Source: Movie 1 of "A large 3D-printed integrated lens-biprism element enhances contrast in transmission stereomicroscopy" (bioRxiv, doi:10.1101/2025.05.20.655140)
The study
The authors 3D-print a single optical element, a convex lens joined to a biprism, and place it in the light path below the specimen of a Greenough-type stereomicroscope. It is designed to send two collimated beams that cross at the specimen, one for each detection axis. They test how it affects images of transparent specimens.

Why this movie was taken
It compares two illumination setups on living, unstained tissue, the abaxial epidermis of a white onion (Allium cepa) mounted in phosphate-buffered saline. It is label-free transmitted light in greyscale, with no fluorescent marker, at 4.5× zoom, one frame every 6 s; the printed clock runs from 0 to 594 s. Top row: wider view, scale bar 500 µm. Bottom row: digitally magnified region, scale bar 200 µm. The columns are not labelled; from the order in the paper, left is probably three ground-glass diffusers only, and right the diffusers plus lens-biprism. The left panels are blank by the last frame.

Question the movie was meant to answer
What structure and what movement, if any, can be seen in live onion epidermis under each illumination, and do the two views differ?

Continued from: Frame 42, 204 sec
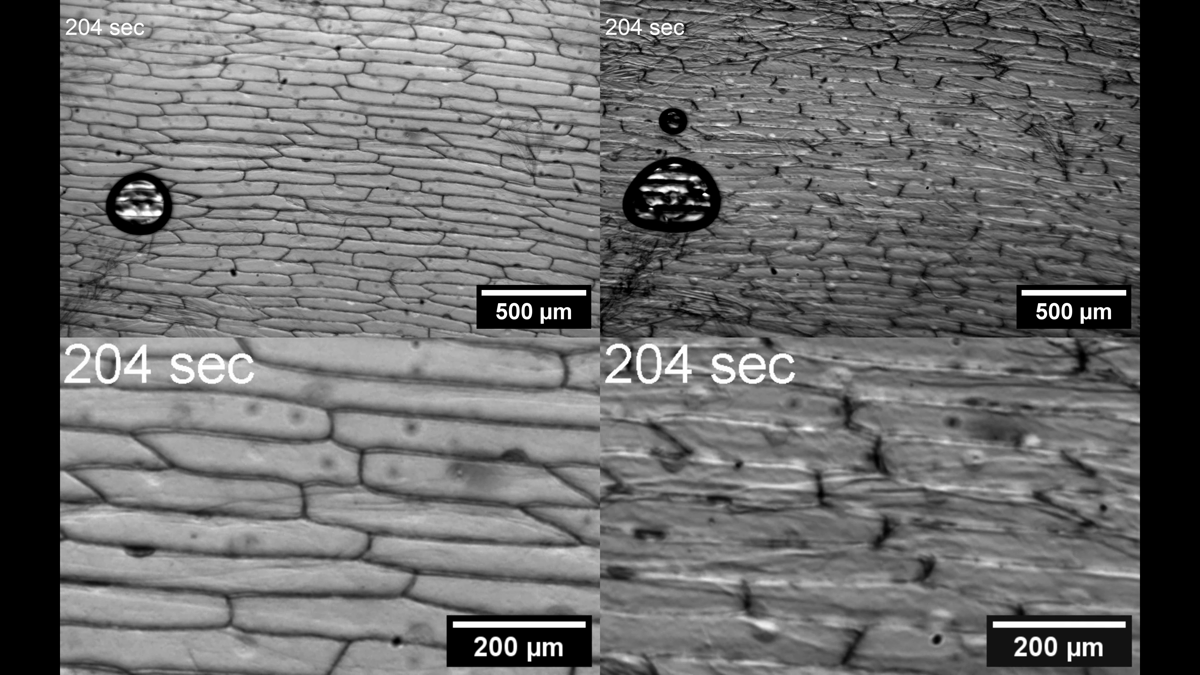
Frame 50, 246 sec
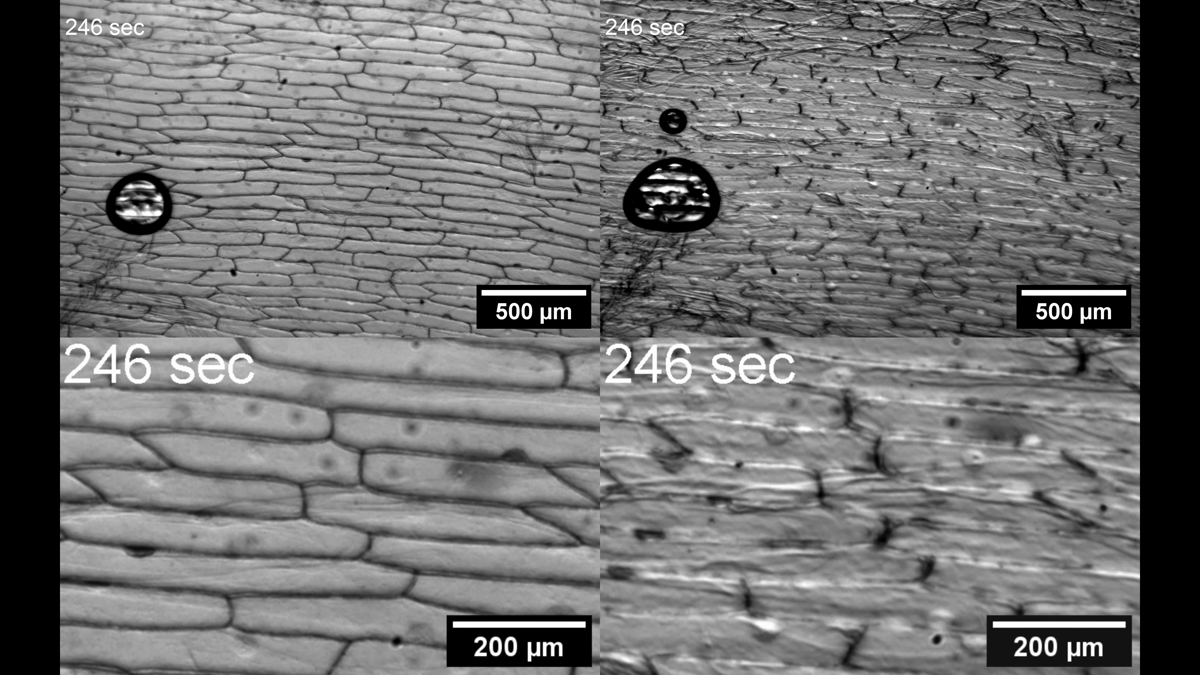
The cells carry distinct dark features along their walls over these 42 s. Under the presumed lens-biprism, a fine dark segment in the long cell travels about 25 µm along one side wall, at roughly 0.6 µm/s, while dark clumps on the opposite wall creep the other way. In the hooked-end cell, material moves toward the end along one wall and away from it along the other, and the dark clump beyond the branched end wall closes on that end.

Cell ends change too: the hooked end loses most of its thin lower arm by 246 s, and a neighbouring end wall grows a short side branch at its foot. Cytoplasm arriving at or leaving the turning point could do this, with the end walls themselves in place.

The lens-biprism view brightens as a whole at about 234 s. That lighting change alters apparent thickness but cannot move features in opposite directions.

Under the presumed diffusers, walls, faint interior lines and the wall-attached half-disc are unchanged.

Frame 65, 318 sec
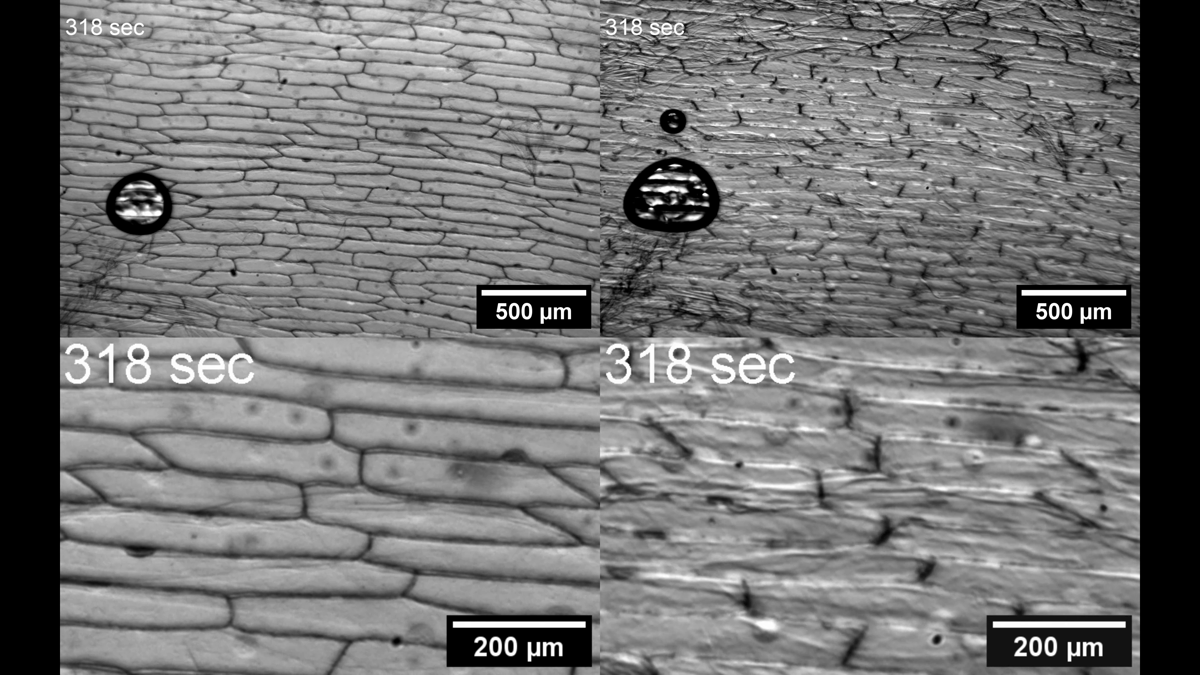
Cell ends rearrange on their own schedules while streaming continues along the walls. Under the presumed lens-biprism, the dark segment in the long cell continues along its side wall until about 294 s, and a grainy dark patch on one wall of the hooked-end cell extends slowly toward the hooked end, at about 0.2 µm/s. The dark clump beyond the branched end wall comes close to that end by about 270 s, and a separate dark speck appears on the other side of that end wall by 282 s before blending into it.

The hooked end becomes a compact wedge without an arm. At a different, oblique end, the lower arm thins and is pale by 306 s, leaving mainly an oblique line, and a neighbouring end wall loses a small curved tail after about 282 s. Changes at separate times in separate cells fit local supply and removal of cytoplasm, although slight wall tilt could contribute at any one end.

Under the presumed diffusers, walls and interiors stay unchanged to the eye.

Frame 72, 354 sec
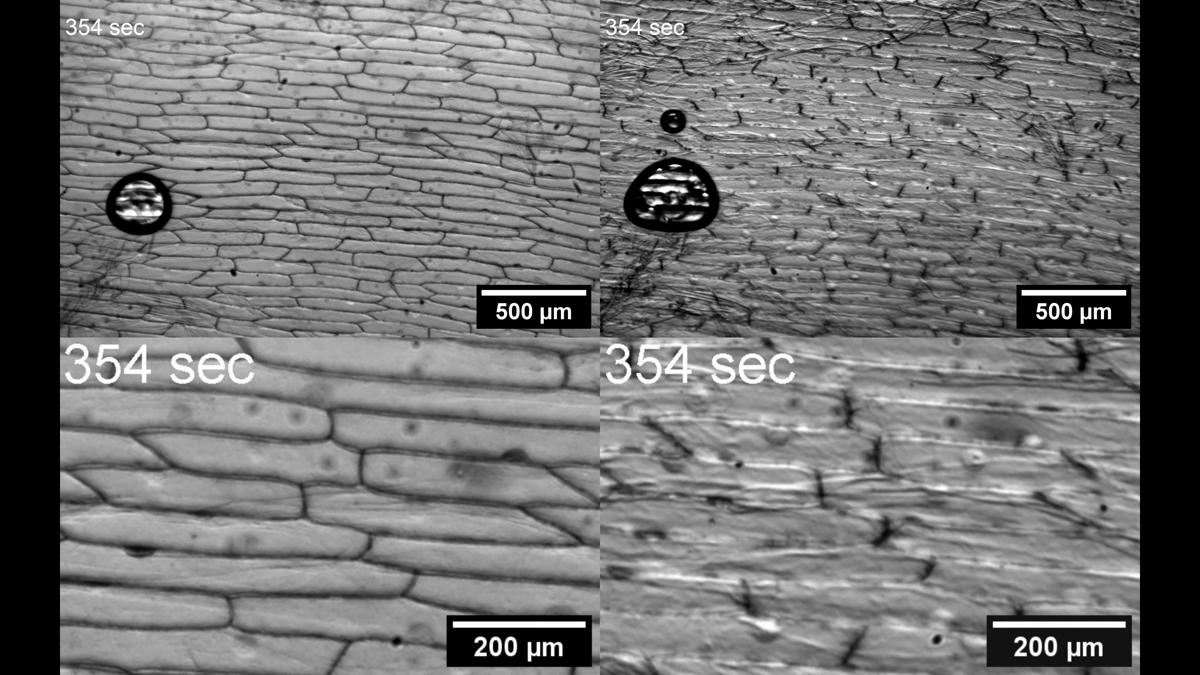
The cells continue to stream material along their walls and to reshape cytoplasm at individual ends. Under the presumed lens-biprism, features move about 12 µm along one wall of the long cell in these 36 s and about 9 µm the other way along its opposite wall. In the hooked-end cell they move toward the end along one side and away along the other.

The hooked end, now a compact dark wedge, narrows by 342 s and becomes a slender curved line by 354 s. The separate oblique end becomes more frayed, with grainy dark fragments beside the place where its lower arm had been. Thinning at one end while another collects fragments, without sliding of the sheet, fits cytoplasm being removed from and delivered to turning points by streaming. The contrast cannot identify the material, and slight tilting of individual end walls remains possible.

Under the presumed diffusers, the matching tissue looks unchanged.

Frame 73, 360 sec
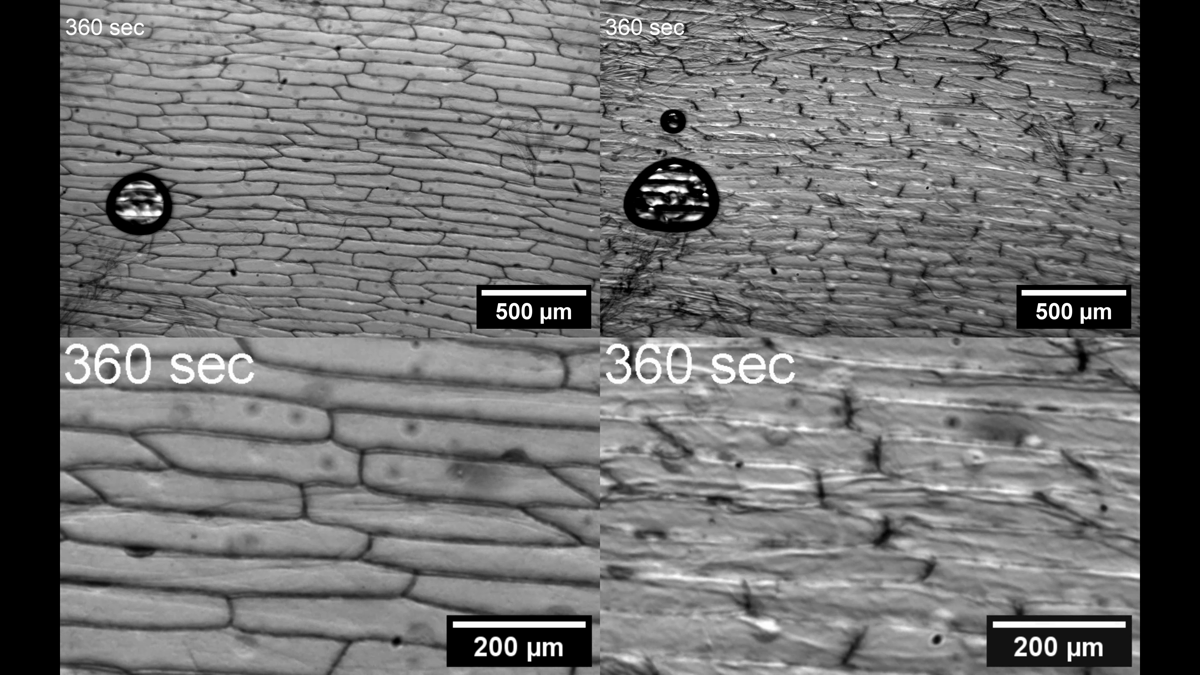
The epidermis keeps its outlines over this single 6 s step, and under the presumed lens-biprism the features along most side walls move by another 1–2 µm in their established directions. Along the lane that leaves the hooked end no shift can be resolved in this step. The slender hooked end keeps its form, and the frayed oblique end neither gains nor loses a clear branch.

The ends again hold still while material passes along the walls, so their changes over tens of seconds are the slower part of the cells' internal movement. One step this short cannot tell a real pause in one lane from measurement noise, and faster small organelles would not be matched from frame to frame.

Under the presumed diffusers, side walls, end-wall junctions, the faint lines inside cells and the wall-attached half-disc all keep their places, so there is no sign of renewed sliding or of turgor loss.

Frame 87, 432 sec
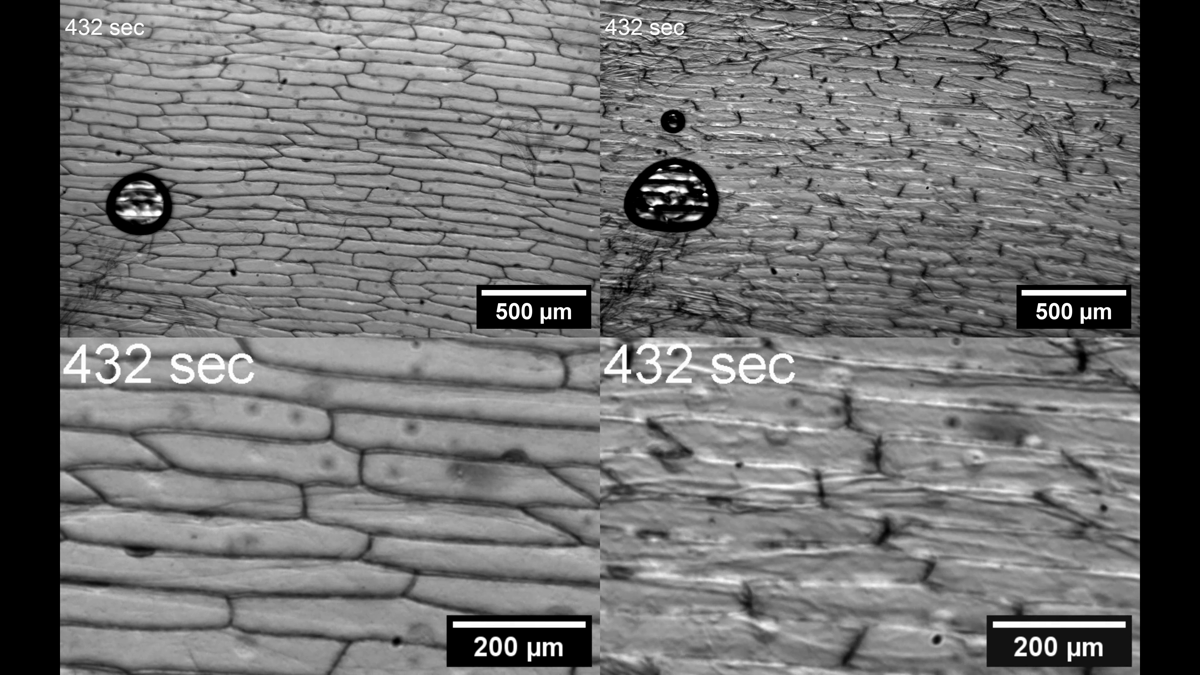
The cells continue two-way streaming along their walls, and the oblique end shows that its dark arm can return. Under the presumed lens-biprism, features travel about 17 µm along one wall of the long cell and about 10 µm back along the other over these 72 s, slower on both sides than in the first minute. In the hooked-end cell and the cell beyond the branched end wall, opposite sides still carry material in opposite directions.

At the oblique end, the dark material is frayed at 360 s, shows a curved edge by 372 s, then gathers until, by 432 s, the oblique line and a distinct lower arm meet at a sharp tip. The branched end carries a curved side arm around 414–420 s that is much reduced by 432 s. Return of lost material fits a mobile pool of cytoplasm fed by streaming better than growth or swelling of the wall, although reversible wall tilt could look similar.

Under the presumed diffusers, the corresponding tissue shows no clear change.

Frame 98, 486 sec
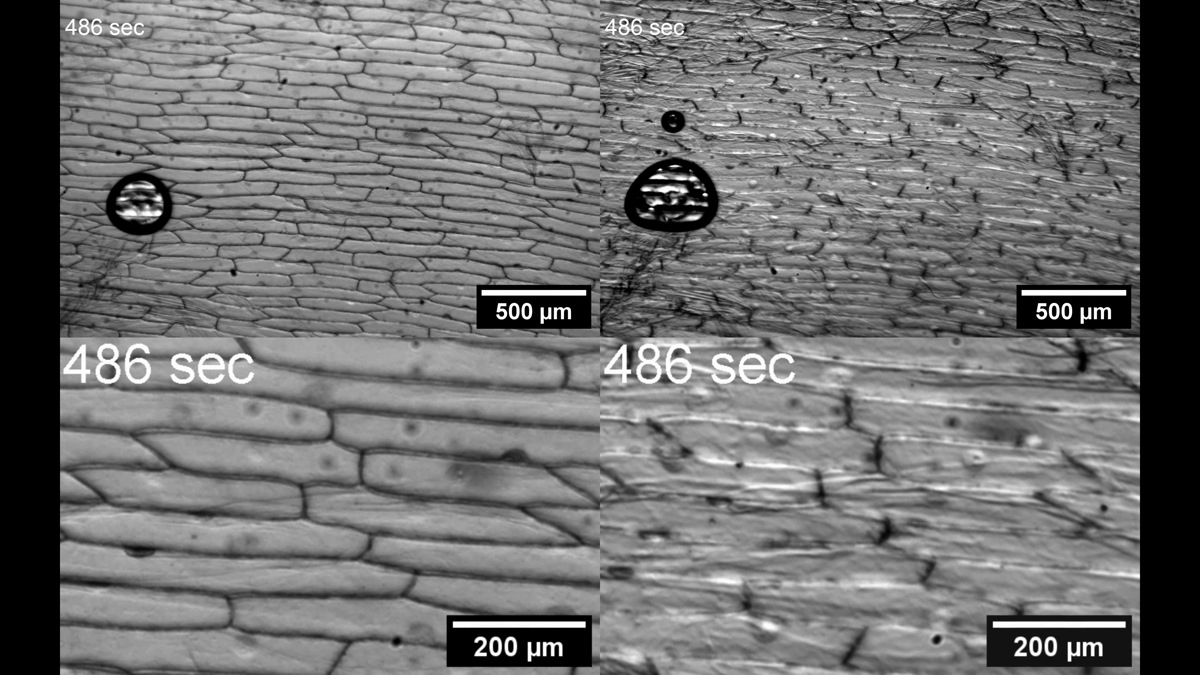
Streaming along the walls continues at about 0.1–0.3 µm/s, and the oblique end enters another phase of loss. Under the presumed lens-biprism, a dark streak in the long cell advances about 17 µm along one side wall in these 54 s, and features on the opposite wall creep the other way. The two sides of the hooked-end cell and of the cell beyond the branched end wall also keep their opposite directions.

At the oblique end, the lower arm is still distinct at 438 s, paler by 450 s, and broken into faint fragments by 486 s, when the oblique line also looks frayed. The hooked end, a separate wall, becomes finer and slightly frayed. The oblique end's arm has now faded, returned and faded again, each over tens of seconds, which argues against growth or steady turgor loss and fits a labile pool or strand of cytoplasm at a turning point. Small reversible tilts of that end wall remain possible.

Under the presumed diffusers, the cells show no matching change.

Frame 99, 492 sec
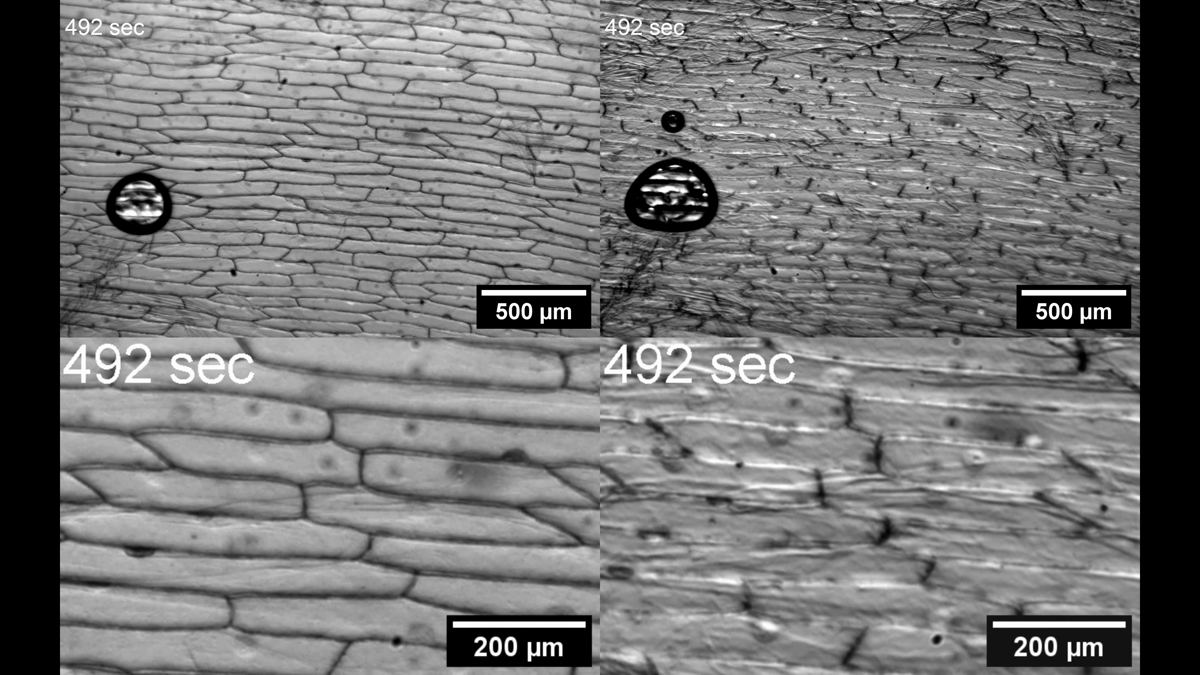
The epidermis keeps its outlines over this single 6 s step, while small shifts along most side walls continue under the presumed lens-biprism. Features move about 2–3 µm in the established directions in the long cell and in the cell beyond the branched end wall; the lane leaving the hooked end shows no clear movement. The dark cell ends keep the shapes they had at 486 s, and the oblique end shows no clear return of its faded arm.

The end material again changes too slowly to register in one step, while material along the walls is still being carried past it. That separation fits a labile pool at the turn beside a moving layer of cytoplasm.

Under the presumed diffusers, side walls, end-wall junctions, the wall-attached half-disc and the faint oblique lines inside cells keep their places, so the sheet has not resumed sliding and no cell visibly loses turgor. The overall brightening of that view at this step is in the lighting and not in the cells.

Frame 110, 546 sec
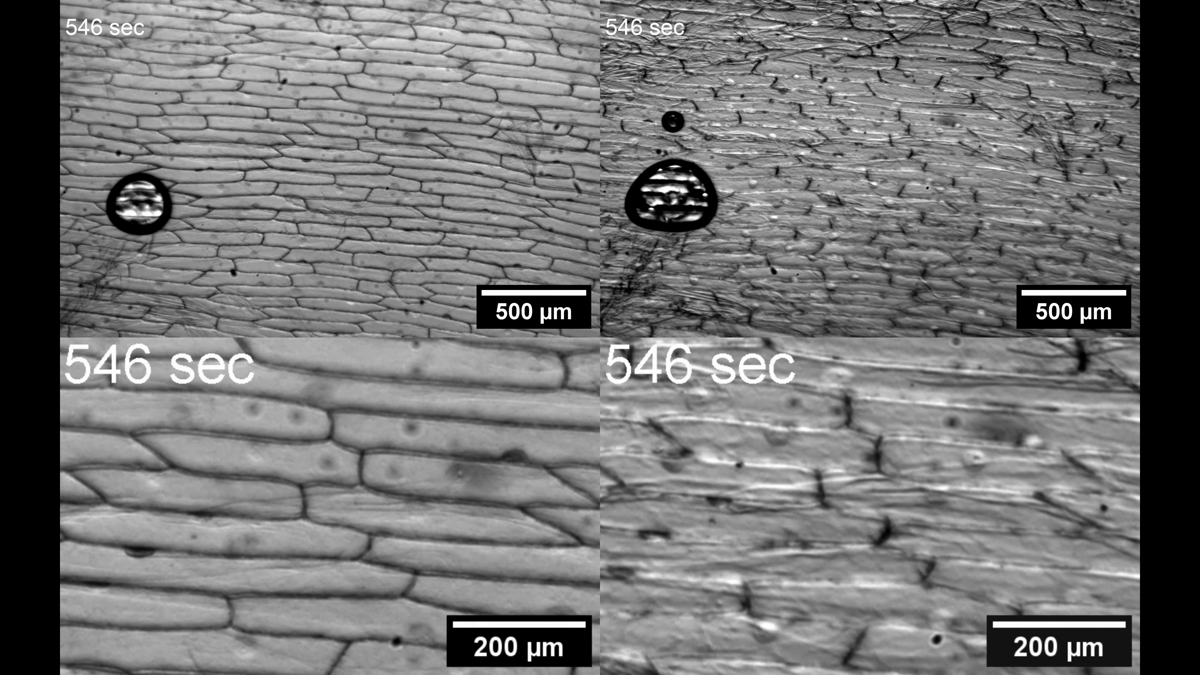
The cells still stream material along their walls, but more slowly, and the oblique end has partly recovered. Under the presumed lens-biprism, features move about 12 µm along one wall of the long cell in these 54 s, against more than twice that in a similar time near the start, and about 6 µm back along the other. In the cell beyond the branched end wall the two sides still run in opposite directions at about 0.2 µm/s. The image stays equally sharp, so the slowing is probably in the cells.

The oblique line is broken and frayed at 492 s, reads as more continuous toward its tip by 522 s, and largely keeps that form to 546 s; faint dark material remains below it, without a clear return of the earlier long arm. A partial return fits cytoplasm collecting again at the turn. Reversible tilting of the end wall could look similar.

Under the presumed diffusers, the cells show no matching change.

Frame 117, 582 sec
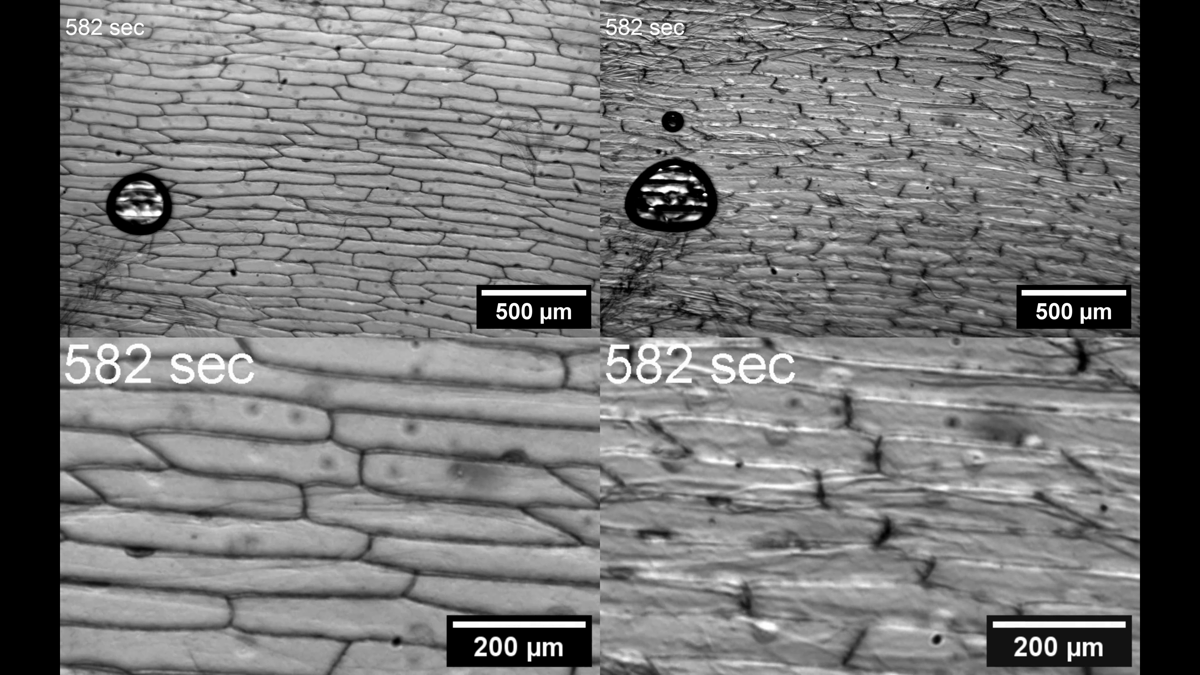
The epidermis shows no clear rearrangement of its cell ends over these 36 s, and movement along the walls is slow. Under the presumed lens-biprism, features advance about 6–8 µm along several side walls, at 0.15–0.25 µm/s, still toward one end on one side of a cell and away from it on the other. One wall of the long cell, which earlier carried clear return movement, is now almost still. The change in the image per step is less than half of what it was in the first minutes, with no loss of sharpness, so the streaming itself has probably weakened.

The lasting dark core of each cell end is probably the fixed end wall refracting light, and the fine side branches that changed earlier are the likelier cytoplasmic part.

Under the presumed diffusers, the walls and wall-attached half-disc stay put, with no sign of plasmolysis or renewed sliding. Stable walls do not show that the cytoplasm is still.

